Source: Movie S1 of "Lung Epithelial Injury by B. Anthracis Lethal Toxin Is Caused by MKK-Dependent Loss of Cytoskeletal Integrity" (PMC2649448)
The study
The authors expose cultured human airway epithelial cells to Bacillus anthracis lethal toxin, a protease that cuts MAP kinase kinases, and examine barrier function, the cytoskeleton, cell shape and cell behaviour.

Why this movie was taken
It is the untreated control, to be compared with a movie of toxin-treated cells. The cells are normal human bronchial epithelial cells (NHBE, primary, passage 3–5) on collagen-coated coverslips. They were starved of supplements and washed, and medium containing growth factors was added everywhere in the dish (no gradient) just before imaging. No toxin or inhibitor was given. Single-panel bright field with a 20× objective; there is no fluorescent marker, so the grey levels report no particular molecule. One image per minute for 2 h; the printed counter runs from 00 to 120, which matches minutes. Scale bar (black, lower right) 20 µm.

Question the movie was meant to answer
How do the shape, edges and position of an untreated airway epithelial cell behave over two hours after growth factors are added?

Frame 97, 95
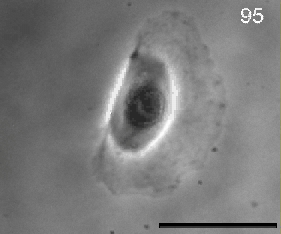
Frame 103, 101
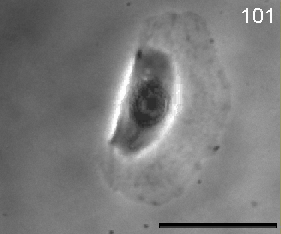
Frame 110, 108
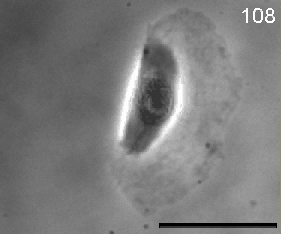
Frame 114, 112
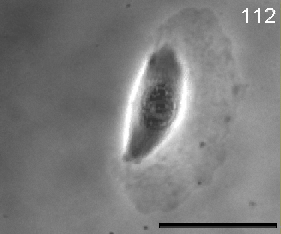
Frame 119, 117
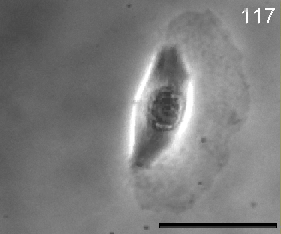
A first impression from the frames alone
The cell picks up one particle and moves it inward then sideways, but crawls over a neighbouring speck without moving it. Seen: a particle that had settled on the collagen by about clock 60 meets the margin at 91 to 95 and stays at or near the edge for about ten minutes. It moves inward by more than 2 µm after 105, then turns and drifts sideways toward the knot side by roughly 1 µm between about 115 and 120. A second speck covered by the same lamella keeps its place. Known: retrograde actin flow carries surface-bound beads rearward, but usually along the flow and not across it. Inference: there may be two transport regimes, with edge capture and retrograde flow first, then either internalisation followed by motor transport or a lateral surface flow toward the knot. The wait at the edge could be the time needed to bind receptors, or to pull the particle off the collagen. For an airway cell, this may be particle clearance during migration.

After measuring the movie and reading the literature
Migrating airway cell drags one speck toward its body
In one untreated airway cell, one speck of debris was moved from the front edge toward the cell body while one neighbouring speck stayed put, and the speck's late change of direction is mostly continued approach to a cell body that is itself moving.

What is untested comes first. The report needs the lamella's own flow around the speck, and my block matching failed to measure it. It also needs to know whether the speck is on or in the cell, which bright field cannot show. Binding, internalisation, motors and airway clearance are therefore inference or open.

What is seen is one speck moved and one not moved, in one cell. The larger speck lies still on the collagen until about frame 95, to a quarter of a pixel once stage shake is removed. As the margin reaches it, it first shifts outward by 0.6 µm (frames 96-106), a step the first reader missed. A dark ruffle then forms on it and it moves inward by 2.7 µm in seven minutes, about 0.43 µm/min. The fainter speck below is covered from about frame 110 and does not move; its small shifts are shared by free specks elsewhere. Drift and confusion of two particles are unlikely. The observation stands.

The two-regime interpretation stands only in part. A sideways component is present from frame 107 on; what changes later is mainly that the inward component stops. Measured from the moving nucleus, the speck closes from 13.3 to 7.2 µm with its bearing kept between 32 and 37 degrees. The change of direction is thus mostly continued approach to a moving body. Against this, in frames 117-121 the nucleus hardly moves in y while the speck's y motion quickens, so about half a micrometre of true sideways motion is left unexplained. An earlier dot rode the cell-body boundary outward and sideways in frames 23-38, so pushing by that front is possible, but the halo's edge still seems about 1.4 µm short of the speck at the end.

Inward carriage was seen in 0 of 5 other movies, most of them poor tests. One of them (S9) has a speck overrun without lasting motion. Of three specks tracked under a lamella, one moved.

The paper does not discuss particles in the passages searched. Its Fig. 4A shows this cell before contact, with a scale bar that disagrees with the movie's by about 2.5 times, so absolute speeds are uncertain. Rearward carriage of edge-bound beads at the speed of actin flow is established in fibroblasts (PMC5299216). What is left is one unmarked particle in a new cell type, with an outward step first. Interest is low.

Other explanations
Chances for the main cause of the inward leg unless stated.
1. Internalisation followed by motor transport (about 13%). For: the particle converges on the nucleus. No pause, or change of focus or size, marks engulfment, but bright field could miss it. Not testable here.
2. Pushing by the advancing cell-body front (about 40% as the cause of the residual sideways part only). For: x reverses to forward as the halo approaches, and an earlier dot rode the boundary. Against: the threshold estimate puts the halo's outer edge about 1.4 µm short of the particle at frame 121.
3. A distinct lateral surface flow toward the knot (about 8%). For: the y motion speeds up in frames 117-121. Against: the bearing from the nucleus changes by only about 4°.
4. Stage drift (under 2%). Against: B and the other fixed specks do not share the motion.
5. Two particles confused (about 3%). Against: one continuous dot of similar width and contrast.
6. Why B is not moved: it could be stuck harder, smaller, or embedded. It is fainter than A (contrast about 34 against 50). Not decidable.

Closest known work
Nearest opened: PMC5299216 (passages): poly-lysine beads placed at the lamellipodial edge of 3T3 fibroblasts move toward the nucleus at the speed of actin (46 nm/s); it notes slowing in the lamellum. Same: rearward carriage from the edge. What is left as new: a stray particle already settled on the substrate, a bronchial cell, a 0.6 µm outward step before the inward leg, and an unmoved neighbour; one example each.
Not opened, abstract or opening only: PMC2535565 (fast lamellipodial and slow lamellar flow); PMC2195451 (phagokinetic track assay); PMC2898774 (primary bronchial cells and pollen particles); PMC2518865 (virus particles carried rearward on actin-rich protrusions).

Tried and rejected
Stage drift and particle confusion were rejected. The first nucleus centroid, by threshold, jumped at frames 107-108 and was replaced by template tracking; chained tracks from two seeds agreed to about 1 px, but direct matches from frame 106 to 121 agreed for the first seed only. Lamellar block matching was uninformative. The first S9 tracking lost its specks and was replaced by template pair matching, poor in frames 65-66. Dot D (frames 35-60) may mix debris and texture and was not used. Checks crashed. Not done: segmentation of the margin at A, a systematic search for particles in the other movies.

